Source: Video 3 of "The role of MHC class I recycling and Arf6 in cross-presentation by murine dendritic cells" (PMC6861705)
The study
The authors examine how MHC class I molecules and the small GTPase Arf6 traffic inside mouse dendritic cells, and whether Arf6 matters for cross-presentation of different forms of the antigen ovalbumin (OVA).

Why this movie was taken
It belongs to live imaging of antigen uptake. Cells of the mouse dendritic line DC2.4, lentivirally transduced to express Arf6-mCherry (red), were given immune complexes of anti-OVA antibody and DQ-OVA (green; colours inferred from the fluorophores). DQ-OVA is self-quenched and brightens when degraded; antibody binding may also affect its signal. Other films use soluble DQ-OVA. This file continues Video 2 with the same cells. Single panel, single optical plane, one image every 30 s at 37°C and 5% CO2. The printed clock runs from 26:00 to 39:30 min:sec (28 frames; the caption says about 15 min); whether its zero is exactly the moment of adding complexes is not stated. No scale bar.

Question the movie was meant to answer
Where are the immune complexes and Arf6-mCherry relative to each other over time, and does either change position?

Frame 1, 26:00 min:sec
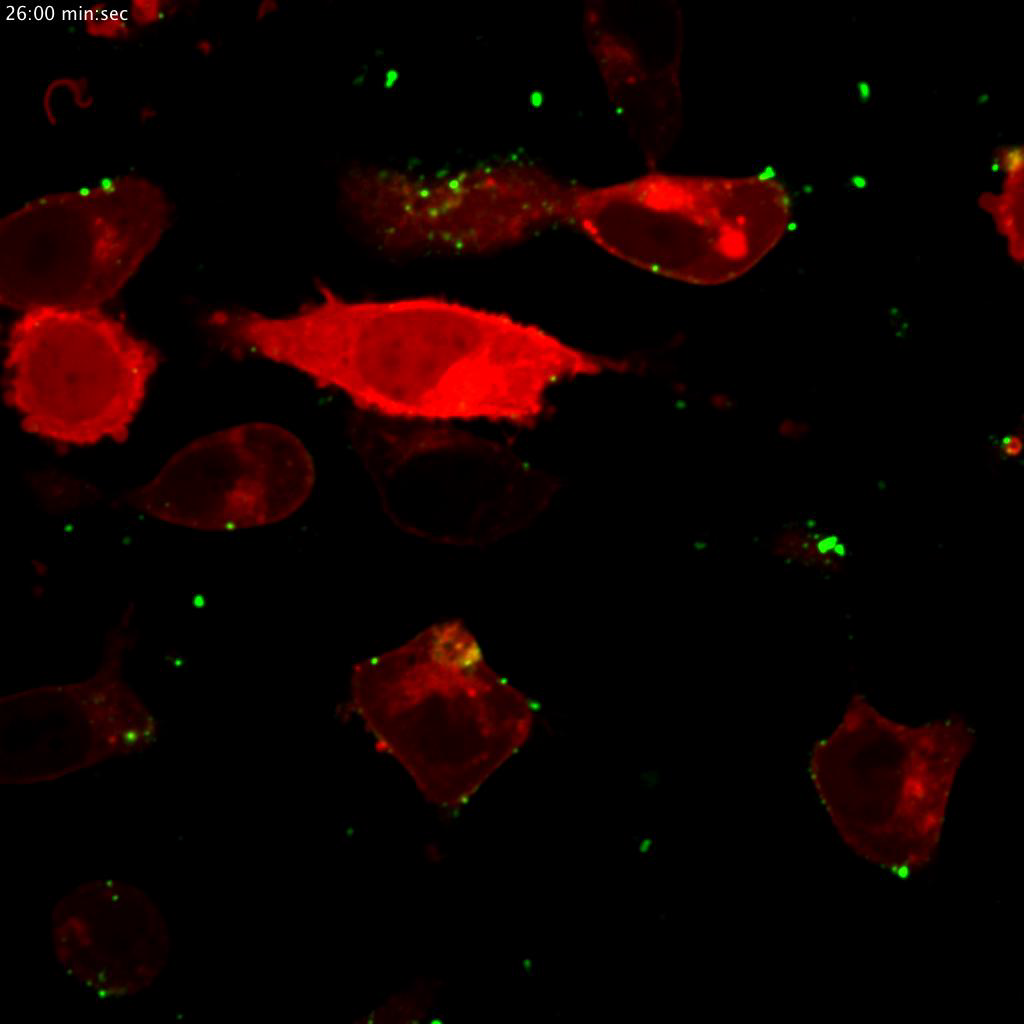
These DC2.4 dendritic cells are capturing antibody-bound antigen, and most of the complexes in this plane are at the cell edge. In dendritic cells generally, Fcγ receptors bind the antibody, cluster and draw complexes into endosomes or phagosomes. There the antigen is degraded, and some of its peptides can be loaded onto MHC class I for CD8 T cells (cross-presentation). Arf6, known from other cells, cycles between GTP- and GDP-bound forms and governs membrane and actin dynamics at the surface and the recycling of endocytosed MHC I (PMC6539230). The film asks whether Arf6 travels with the complexes.

Arf6-mCherry outlines the plasma membrane and fills patches beside the dark nucleus, probably a recycling compartment. In the brightest cells the protein also floods cytosol and nucleus, so overlap there means little. DQ-OVA dots stud many margins without obvious Arf6 enrichment. A minority already share compartments with Arf6: one corner of an angular cell, where mixed vesicles ring a dark centre, and spots inside cells cut by the field's edges. The preceding film of these cells shows the corner filling with antigen as a looped protrusion retracts, so it is not a new uptake cup. The elongated cell with scattered dots may be sliced near its surface, so those need not be internal. Complexes lying free between cells already shine, so brightness alone does not prove degradation.

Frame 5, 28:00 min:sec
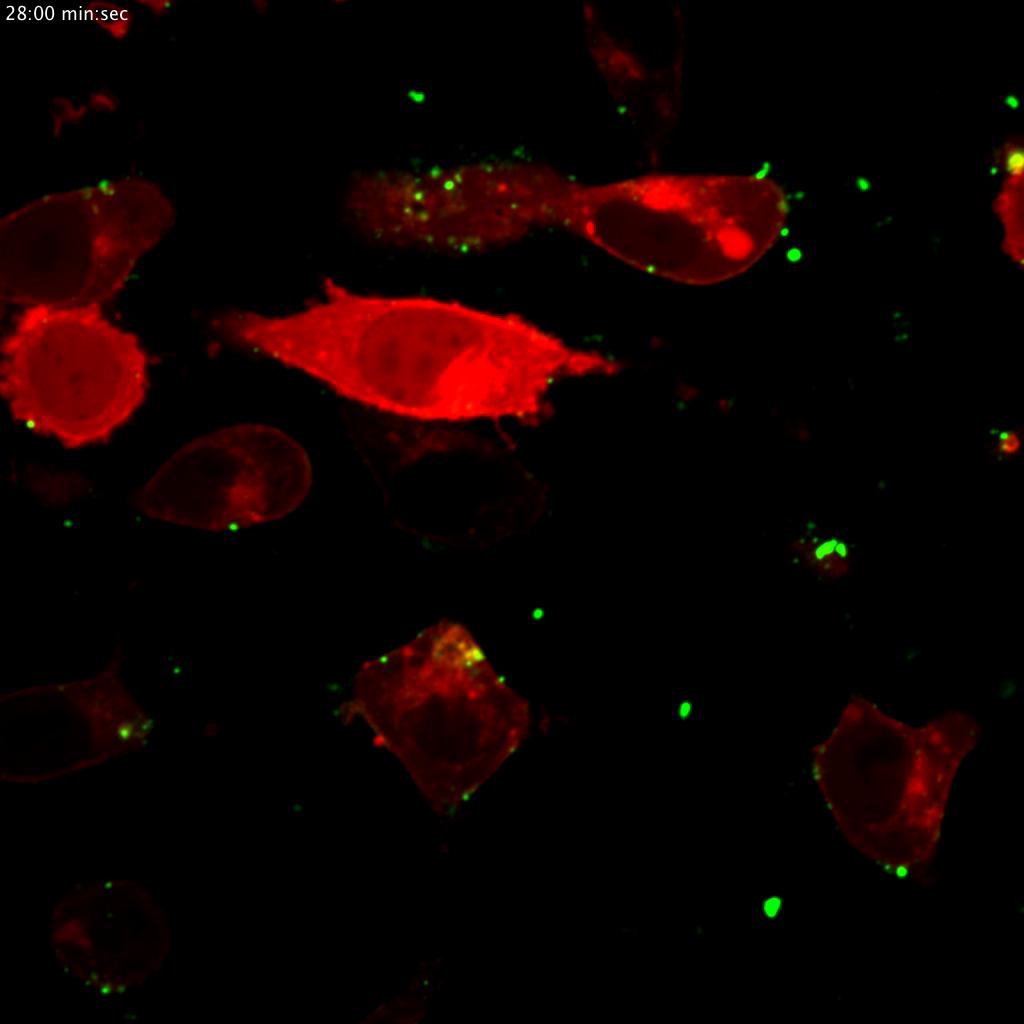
The cells are holding most captured complexes at the surface, but one antigen spot is already moving inward. Free DQ-OVA aggregates change from image to image, while the dot on the teardrop cell's margin and those around the angular cell keep nearly the same places for two minutes. That fits tethering, presumably by Fcγ receptors. In the weakly expressing round cell, a dot just inside the rim dims by 27:00 but remains traceable, and by 28:00 it lies about twice as deep, roughly a third of the cell's diameter from that rim. This could be an endosome carrying antigen inward, without obvious Arf6 around it; antigen sliding over the cell's upper or lower surface is not excluded. On the strongly expressing round cell's upper neighbour, one of two bright marginal dots leaves this plane at 28:00, with fainter spots just inside the edge; uptake and defocus both remain possible.

Arf6-mCherry keeps its juxtanuclear patches and gathers at none of the static marginal dots. The strongly expressing round cell gains a rim dot at 28:00. The angular cell's corner stays mixed, its vesicles still surrounding a dark centre. In the strongly expressing cell at the edge of the field, the shared spot nearly doubled within 30 seconds and stayed bright, from arriving complexes, dequenching or a focal shift.

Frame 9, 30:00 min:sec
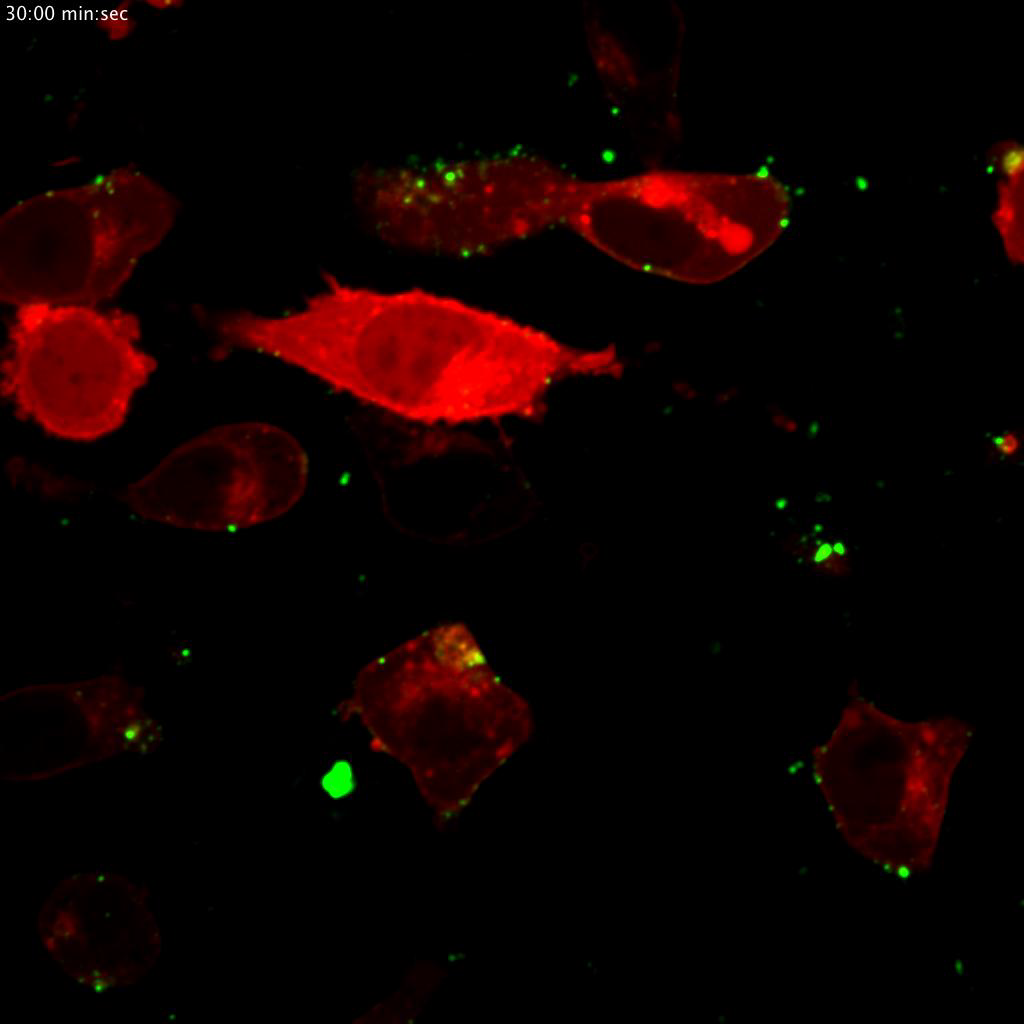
The dendritic cells keep hold of most captured complexes, but capture is selective and not always lasting. The teardrop and angular cells retain their marginal DQ-OVA dots, still without Arf6 gathering there. In macrophages and other phagocytes, Arf6 activation peaks within about two minutes of particle binding (PMC6539230), so long-docked complexes may be past that stage, and Arf6-mCherry reports where the protein is, not whether it is active. A few complexes between cells also stay put, so persistence alone does not prove Fcγ-receptor tethering.

The strongly expressing round cell's rim dot fades over about a minute and is gone by 29:30 with no inward track, so release or defocus is as plausible as uptake. A very large aggregate comes almost against the angular cell at 29:00, yet by 30:00 it lies farther off, so that approach did not become capture. The weakly expressing round cell's inner dot stays faint and advances little.

A faint shared patch strengthens on the teardrop cell's blunt margin at 29:30, perhaps a docking site. The angular cell's corner stays granular and mixed, as expected of a lasting endosomal cluster more than a brief uptake cup. In the cell joined to the dotted elongated one, Arf6-rich patches touch, but overlap within the slice could explain that.

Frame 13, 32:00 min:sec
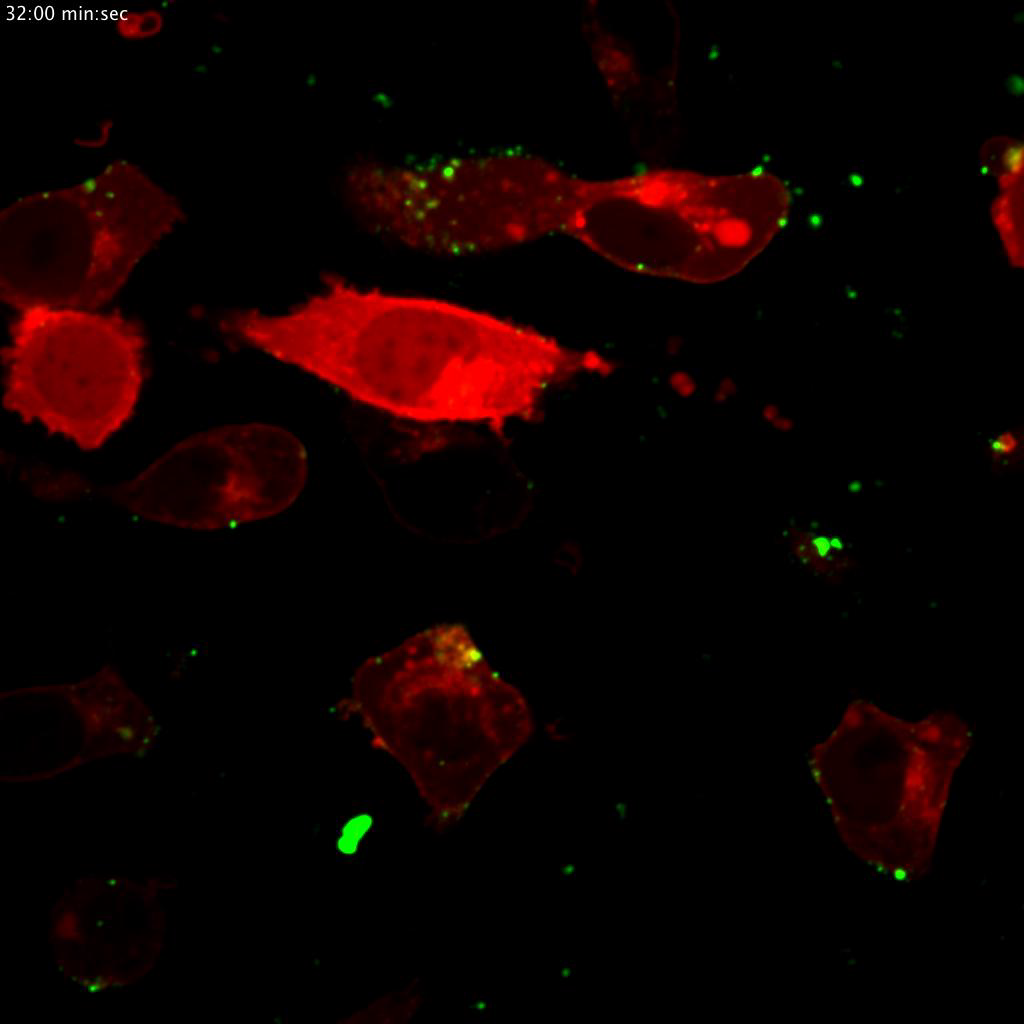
The dendritic cells are still holding most complexes at the surface, while antigen inside two cells changes in opposite ways. In the weakly expressing cell cut by the field's edge, nearest the angular cell, a bright DQ-OVA deposit loses over half its signal between 30:00 and 32:00 while Arf6 there falls only slightly. Degradation alone should dequench DQ-OVA, so its contents may have dispersed or the vesicle left focus. General bleaching is unlikely because other dots stay bright. In the weakly expressing round cell, the inner dot brightens from 31:30 and lies about 40% of a cell diameter from its starting rim. It may be returning to focus, or its antigen may be dequenching.

The angular cell's corner stays mixed. The marginal dot beside it dims by about a third at 31:00 and partly recovers by 32:00 in the same place, which favours a focal shift over uptake. Another dot keeps its place at the tip of a thin protrusion. A very large aggregate, possibly the one seen earlier, tumbles close to this cell without settling.

The teardrop cell's underside dot persists, but its blunt-margin patch weakens, so lasting docking there is uncertain. The strongly expressing round cell pushes out a point, probably actin-driven, and a faint shared patch begins to show where it meets its upper neighbour.

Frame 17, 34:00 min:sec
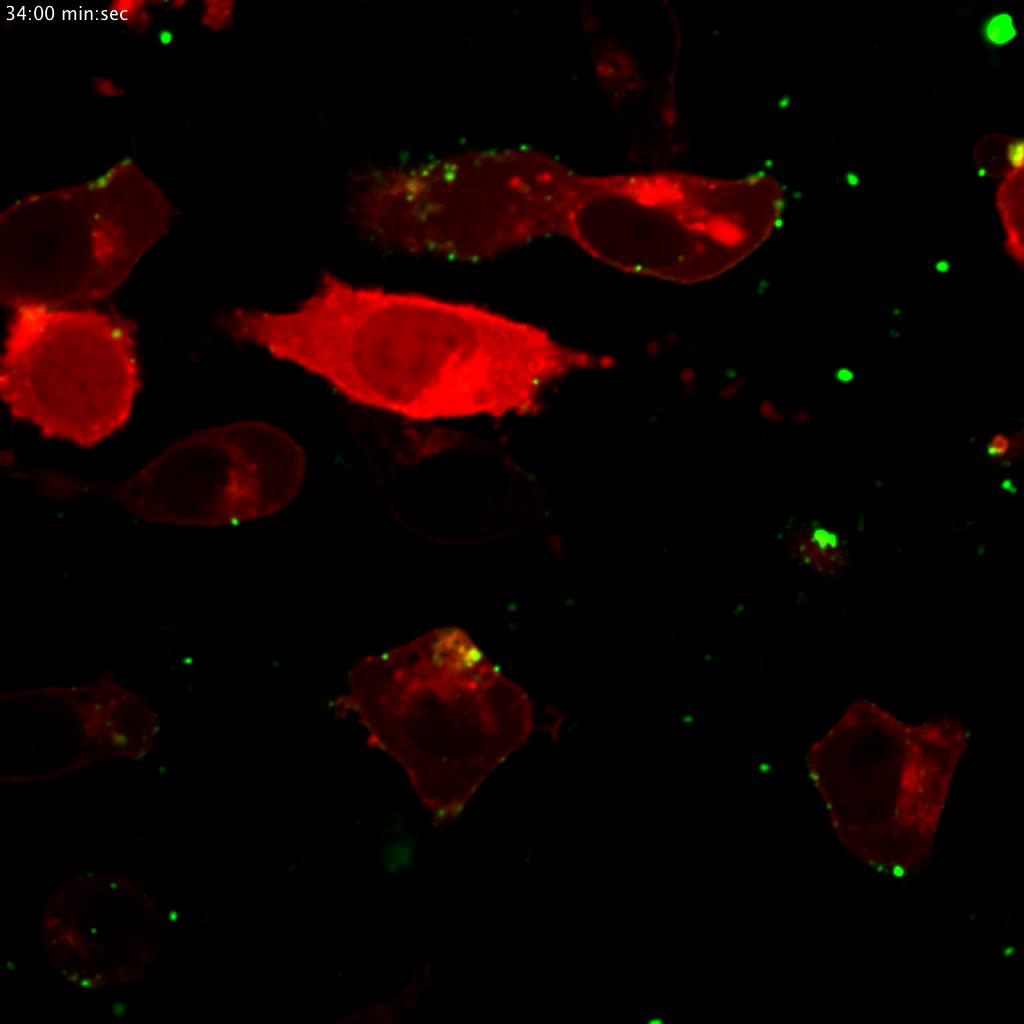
The dendritic cells are keeping, and in places adding to, antigen at their margins, while DQ-OVA also builds up inside an Arf6-rich region. Where the strongly expressing round cell meets its upper neighbour, DQ-OVA signal rises about fourfold between 32:00 and 34:00 and resolves into spots as the Arf6-rich area grows. Vesicles may be gathering there or entering focus; mCherry bleed-through is unlikely because equally bright Arf6 in the spindle-shaped cell shows almost none.

Contact alone does not make capture permanent. A large DQ-OVA aggregate abuts the angular cell's lower tip at 33:00 and is gone by 33:30, with only a faint blurred cloud below the tip at 34:00. Perhaps too few Fcγ receptors engaged it to resist drift. By contrast, the dot on that cell's upper margin has recovered its brightness, and DQ-OVA lengthens along the upper edge of the cell above the round one, without clear Arf6 enrichment.

The angular cell's corner remains mixed, still consistent with a stable endosomal cluster. In the dotted elongated cell, scattered dots become fainter while a small overlapping patch remains; no dots can be followed into it. The weakly expressing round cell's inner dot brightens further, nearly midway across. The strongly expressing round cell shows a new dot just inside its rim at 34:00, too recent to call uptake. The dimmed deposit near the angular cell stays weak.

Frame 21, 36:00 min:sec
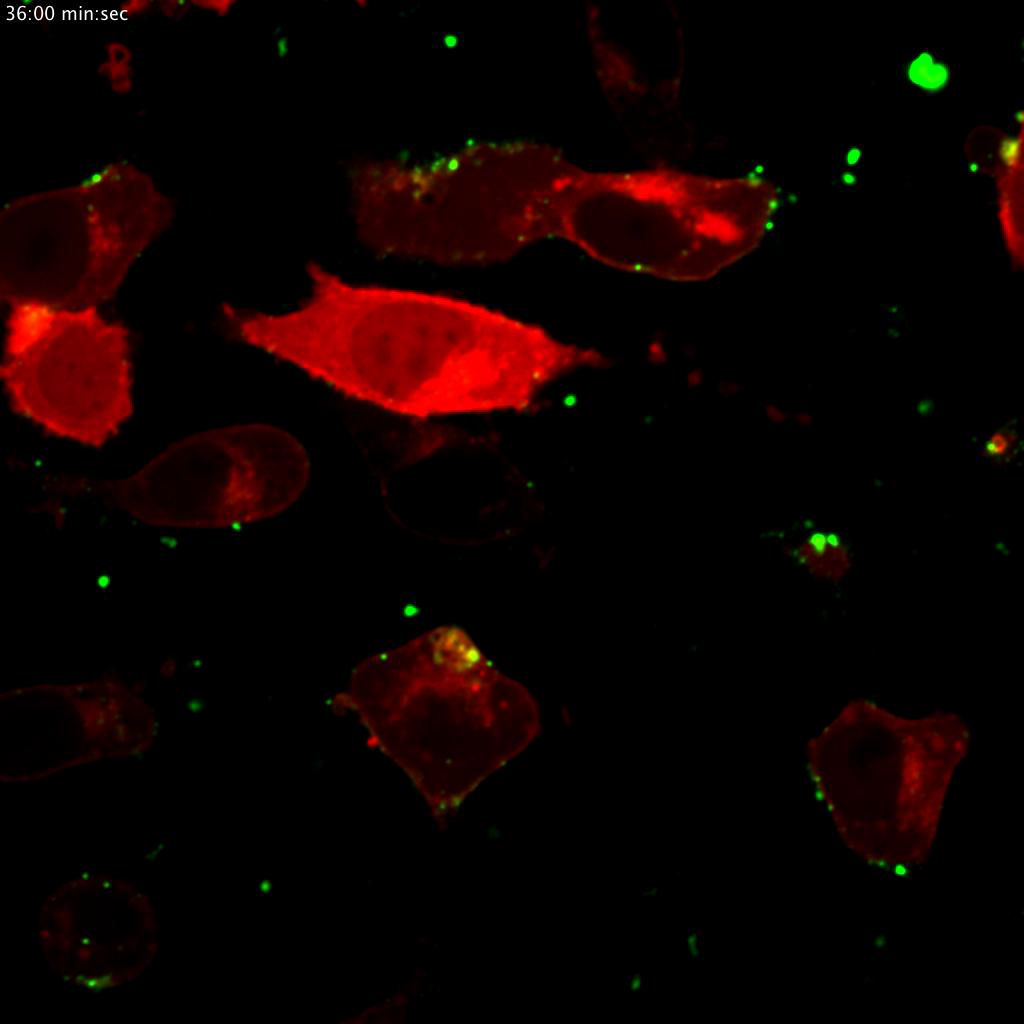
The dendritic cells still hold antigen at the surface without visibly recruiting Arf6 there, and the slice through one cell now changes enough to show where its dots were. By 36:00 the dotted elongated cell shows smooth cytosol inside a crisp membrane outline, and bright dots on its lower edge vanish together between 35:30 and 36:00. The plane has probably moved from near its surface into its interior, so many of the scattered dots were likely surface-bound, and their loss is not clearance. A dark vacuole lies beside its remaining mixed patch.

On the tip of the cell joined to it, two rim dots are both bright from 34:30 and keep their places as free complexes pass. Its Arf6-rich patches stay deep and send nothing visible toward them. Tethering therefore does not seem to require strong Arf6 accumulation, though a small or brief pool could go undetected.

On the cell above the strongly expressing round one, the DQ-OVA streak gives way to a compact dot from 34:30, perhaps as bound Fcγ receptors cluster; a focal shift could look similar. At their contact, the shared DQ-OVA and Arf6 patch keeps strengthening. The weakly expressing round cell's inner dot is bright and more than half a cell diameter from its starting rim. The angular cell's corner persists. The dot inside the strongly expressing round cell's rim disappears without an inward track.

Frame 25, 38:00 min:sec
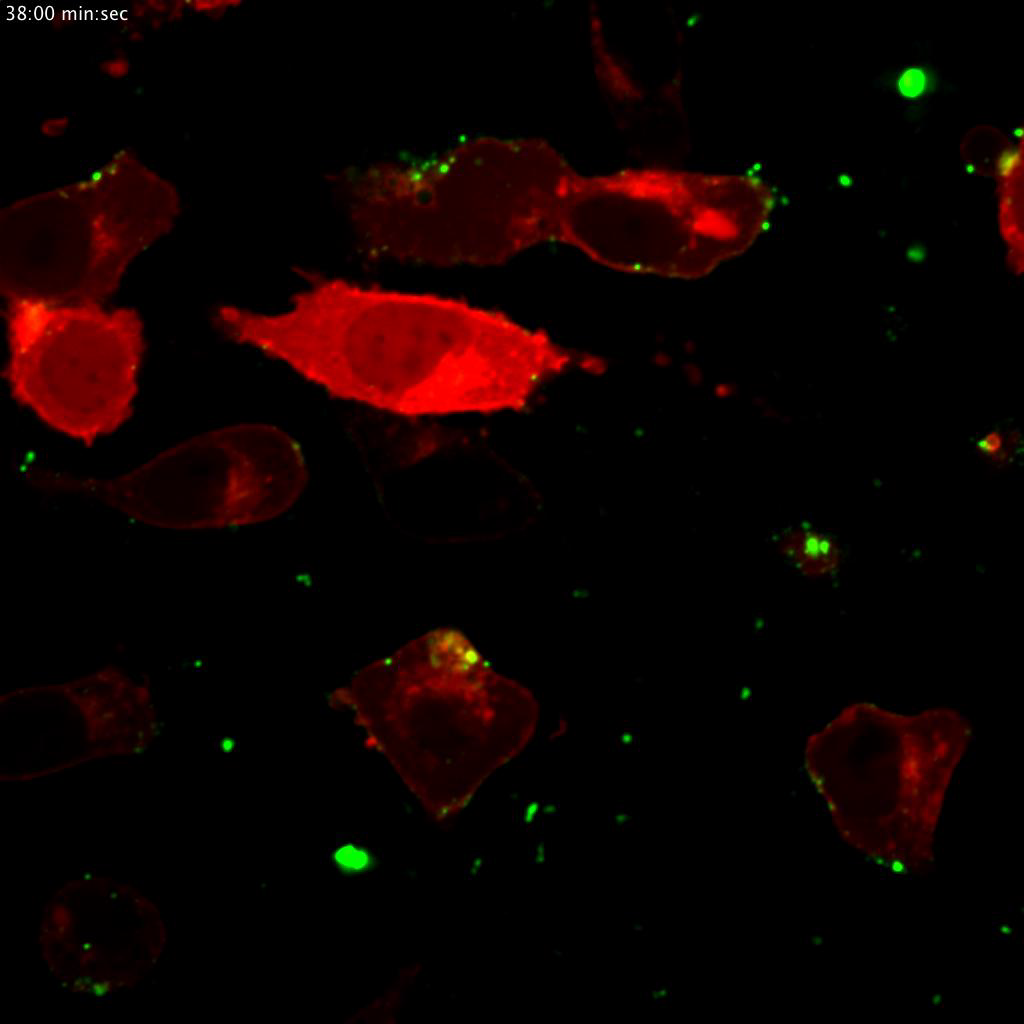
The dendritic cells still keep much of their antigen at the margin, but even long-held complexes can be lost from this plane. On the teardrop cell, the underside DQ-OVA dot, in place for most of the film, weakens from 36:30 and is barely visible by 38:00. No spot moves inward, so uptake, release and a focal shift all remain possible. On its blunt margin, faint DQ-OVA overlapping the Arf6-mCherry-lined membrane returns, clearest at 38:00. This revives the idea of a docking site there, although membrane Arf6 could overlap without being recruited.

The weakly expressing round cell's inner dot reaches about 60% of a cell diameter from its starting rim by 36:30 and then holds that depth. Arf6 spots lie nearby without surrounding it, so its inward shift, if it is an endosome, ran without visible Arf6 accumulation.

A smaller aggregate touches the angular cell's side protrusion at 37:00 and is gone by 37:30, again contact without lasting capture. Meanwhile its upper margin dot stays fixed and its mixed corner keeps one bright shared spot. In the dotted elongated cell, Arf6 rims the dark vacuole while DQ-OVA stays mainly on one side. The strongly expressing spindle-shaped cell's tip remains beaded, as it was around 33:00 to 34:00, probably a thinning or retracting protrusion, and a rounded swelling appears at its opposite end.

